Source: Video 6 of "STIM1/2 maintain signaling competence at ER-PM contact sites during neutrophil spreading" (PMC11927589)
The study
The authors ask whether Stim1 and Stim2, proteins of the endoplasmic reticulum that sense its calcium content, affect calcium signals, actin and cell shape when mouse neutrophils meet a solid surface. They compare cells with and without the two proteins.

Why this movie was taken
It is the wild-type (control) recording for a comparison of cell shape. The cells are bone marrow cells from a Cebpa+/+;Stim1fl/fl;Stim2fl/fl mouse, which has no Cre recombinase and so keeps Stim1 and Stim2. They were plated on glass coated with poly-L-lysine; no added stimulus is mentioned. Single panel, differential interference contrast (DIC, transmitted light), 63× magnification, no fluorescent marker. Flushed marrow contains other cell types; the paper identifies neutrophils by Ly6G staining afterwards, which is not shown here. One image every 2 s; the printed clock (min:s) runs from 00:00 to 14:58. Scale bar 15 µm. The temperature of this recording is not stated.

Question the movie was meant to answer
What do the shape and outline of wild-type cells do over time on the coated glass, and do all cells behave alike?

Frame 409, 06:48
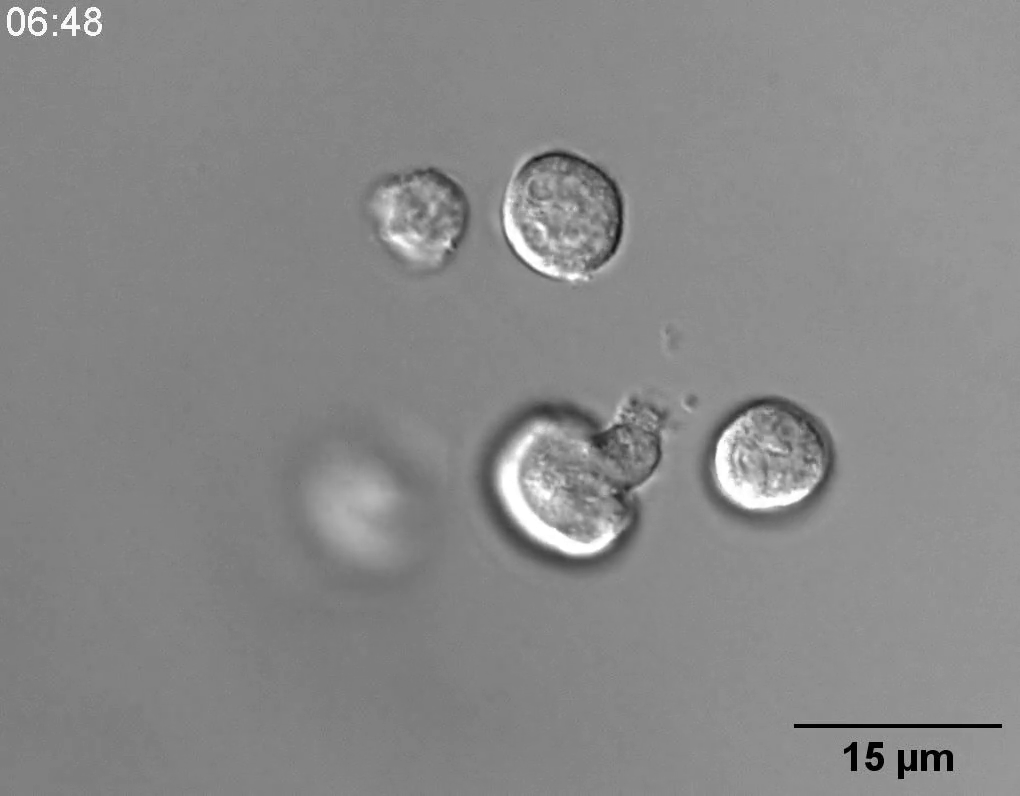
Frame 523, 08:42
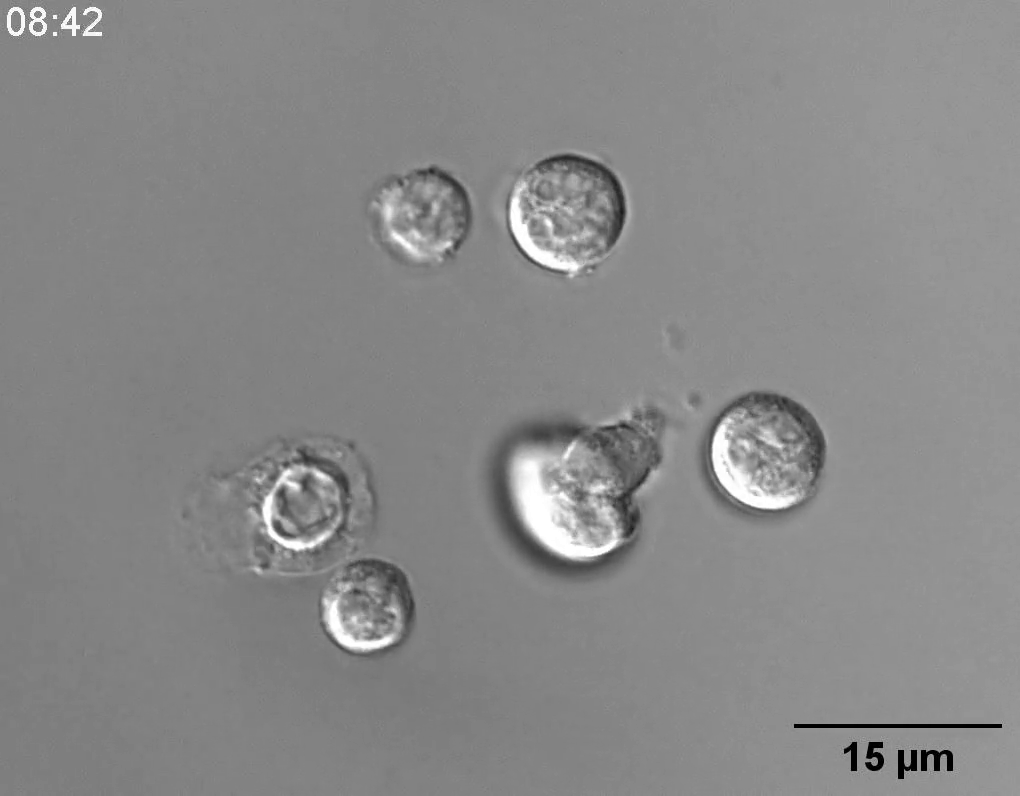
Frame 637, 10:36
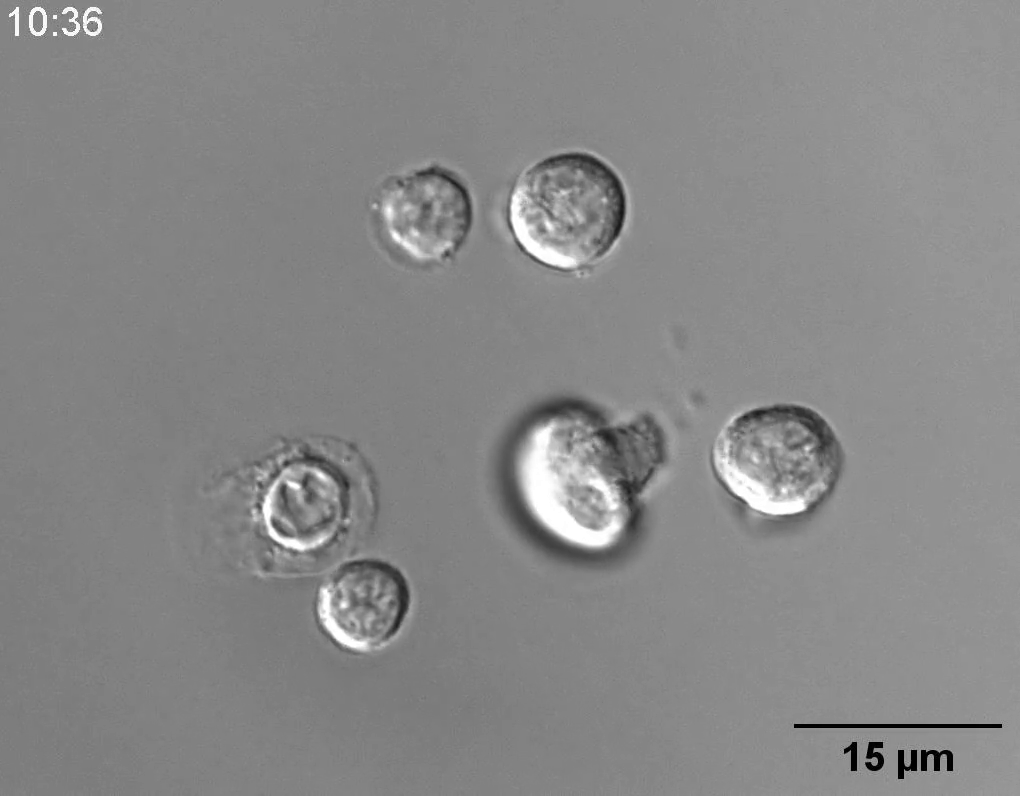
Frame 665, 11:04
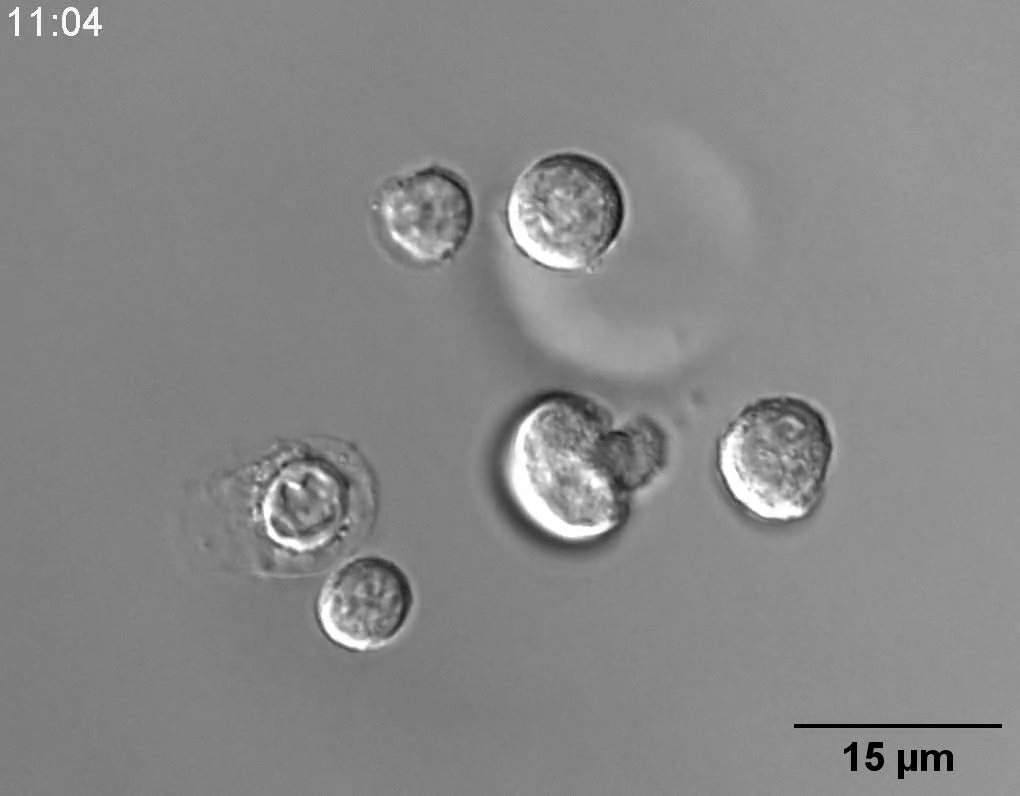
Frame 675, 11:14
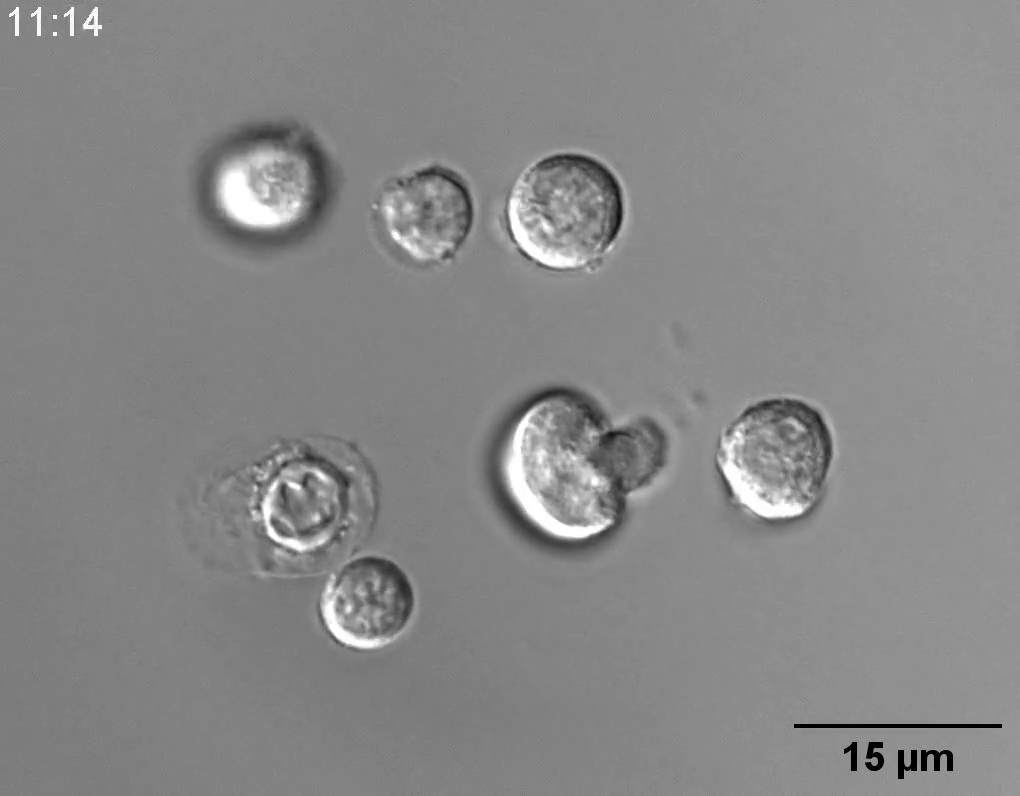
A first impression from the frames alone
The first cell appears to pass its contents repeatedly across a constriction between two attached regions. Seen: the lobe is about 7 µm wide at 06:00, under 5 µm by 06:48, swollen again by 08:42, a wedge around 09:10, refilled around 09:50-10:10 and emptied again by 10:36. The main body changes in the opposite sense, and the tip stays put. Known: cortical actomyosin contraction can push cytoplasm between compartments of one cell, and local calcium rises can drive it. Inference: two contractile compartments compete across a neck, so an anchored cell oscillates instead of migrating. Two emptyings about 85 s apart do not establish a rhythm. DIC cannot show volume, calcium or myosin.

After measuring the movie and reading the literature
Anchored marrow cell empties one lobe once
In one of seven cells in this recording, a lobe beside a small anchored tip emptied toward the main body once in a way that both its outline and its inner texture support, but the claimed repeats did not pass the same two tests, and bulging and retracting of this kind is an ordinary behaviour of contractile cells.

The claim of repeated transfer did not survive: only 1 of 3 emptyings, in 1 of 7 cells, passes both tests that could be run here, shrinkage of the lobe and texture moving toward the body. Volume, calcium and myosin cannot be tested in this DIC movie.

The first cell to land is attached near a small granular tip, with most of its body above the focal plane. Between tip and body a lobe grows, is pinched by a neck and shrinks. Its hand-traced area fell from 34.3 µm² at frame 357 to 13.9 at frame 413, 56 s later, against a tracing error of about 1.5. Neck texture then moved toward the body (+0.6, then +1.4 µm/min), after moving toward the tip while the lobe filled (-1.0 in frames 265-321). A kymograph shows streaks running from lobe into body. This supports one transfer within a continuous cell. Two readings weaken it: the tip window also drifted about +0.45 during the emptying, and the body window did not move away from the lobe.

The later events fail. In the refill, flow toward the tip (-1.3, while the control cell read -0.5) came in frames 445-473, when the area fell; the area doubled in frames 473-509, when flow was near zero. In emptyings two and three the flow had the wrong sign (-0.44 and -0.42), and the third area change is about the tracing error. At frames 515-545 an internal arc lies inside the body outline and the lobe's right edge hardly moves, so the raised body probably tips over the lobe. Body area did not change in the opposite sense; both crude measures rose and fell with the lobe, though halo makes them poor. There is no rhythm.

In 1 of 4 other movies, Video 7 (Stim1/2 knockout), one tip-held cell shows shifting constriction lines and bulges, by eye. Sampled frames of Videos 1, 10 and 11 show none.

The paper says knockout neutrophils often show pseudopods that bulge and retract, and contrasts them with wild-type lamellipodia; Figs. 4, S3 and 7 do not plot lobes. This wild-type-movie cell has no Ly6G image and may not be a neutrophil, so it does not contradict the paper. The nearest paper opened describes bleb filling and retraction with STIM-Orai1 calcium in cancer cells; another describes contractility-driven large blebs in zebrafish progenitors. The searches covered titles and abstracts only.

Best reading: ordinary bulging and retraction in one anchored marrow cell, with one supported emptying; later changes are mostly overhang. The mechanism is inference.

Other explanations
(1) Overhang/focus only: the raised body tilts over a lobe of constant volume, or the whole raised cell tips. For: body out of focus throughout; at f515-545 an internal arc that looks like the back edge of the lobe lies inside the body outline while the lobe's right edge stays fixed; emptyings 2 and 3 have flow of the wrong sign; refill flow and area disagree. Against, for emptying 1: the free lower edge of the lobe moves in by about 30 px (2 µm) between f357 and f413 and neck flow is toward the body; but its right edge moves by only about 6 px. Likely main cause of emptyings 2 and 3 (about 65%); about 25% for everything.
(2) Two overlapping cells or a cell with an attached fragment. For: at f357 the lobe looks like a complete circle. Against: texture crosses the boundary and the lobe grows out between tip and body from f181. About 8%.
(3) Late cytokinesis with polar oscillation. For: two compartments and a neck. Against: the constriction shifts and no furrow completes in about 13 min. About 3%.
(4) A regular two-compartment oscillator: under 5%; no rhythm.
Cell identity cannot be told: no Ly6G image.

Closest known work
Nearest opened: PMC7817837 (opened, passages): DLD1 cancer-cell blebs expand by cytoplasmic influx and retract as cortex reassembles, with STIM-Orai1 calcium in expanding blebs. Same: filling and emptying of a protrusion. Differs: cell type, many blebs, no anchored tip or persistent neck.
PMC11927589 (source, opened): same assay; bulging and retracting pseudopods reported in knockout cells. Differs: this is one unlabelled cell in the wild-type movie.
PMC4328143 (opened, passages): contractility fluctuations drive large blebs and stable-bleb polarity in zebrafish progenitors. Differs: ends in polarised migration.
PMC4632591 (abstract only): blebbing as oscillatory expansion and contraction in numerous cell types. PMC3808352 (abstract only): neutrophil uropod retraction via RhoA/myosin.
Left as new: only that a single tip-anchored marrow cell shows one such emptying across a neck; small.

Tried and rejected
Automatic silhouette split at the notches: defocus halo closes them, so outlines were drawn by hand. Body anti-correlation: two proxies, both positive, halo-contaminated. Rhythm by autocorrelation: none. Dense optical flow gave no output, replaced by windowed Lucas-Kanade. First outline script ran out of memory. Repeated transfer: rejected, emptyings 2 and 3 have flow of the wrong sign. Refill as measured inflow: rejected on checking, because flow and area do not coincide in time. Video 7 not quantified: focus changes between f341 and f361. Flow windows are fixed, so moving edges and shading contribute.

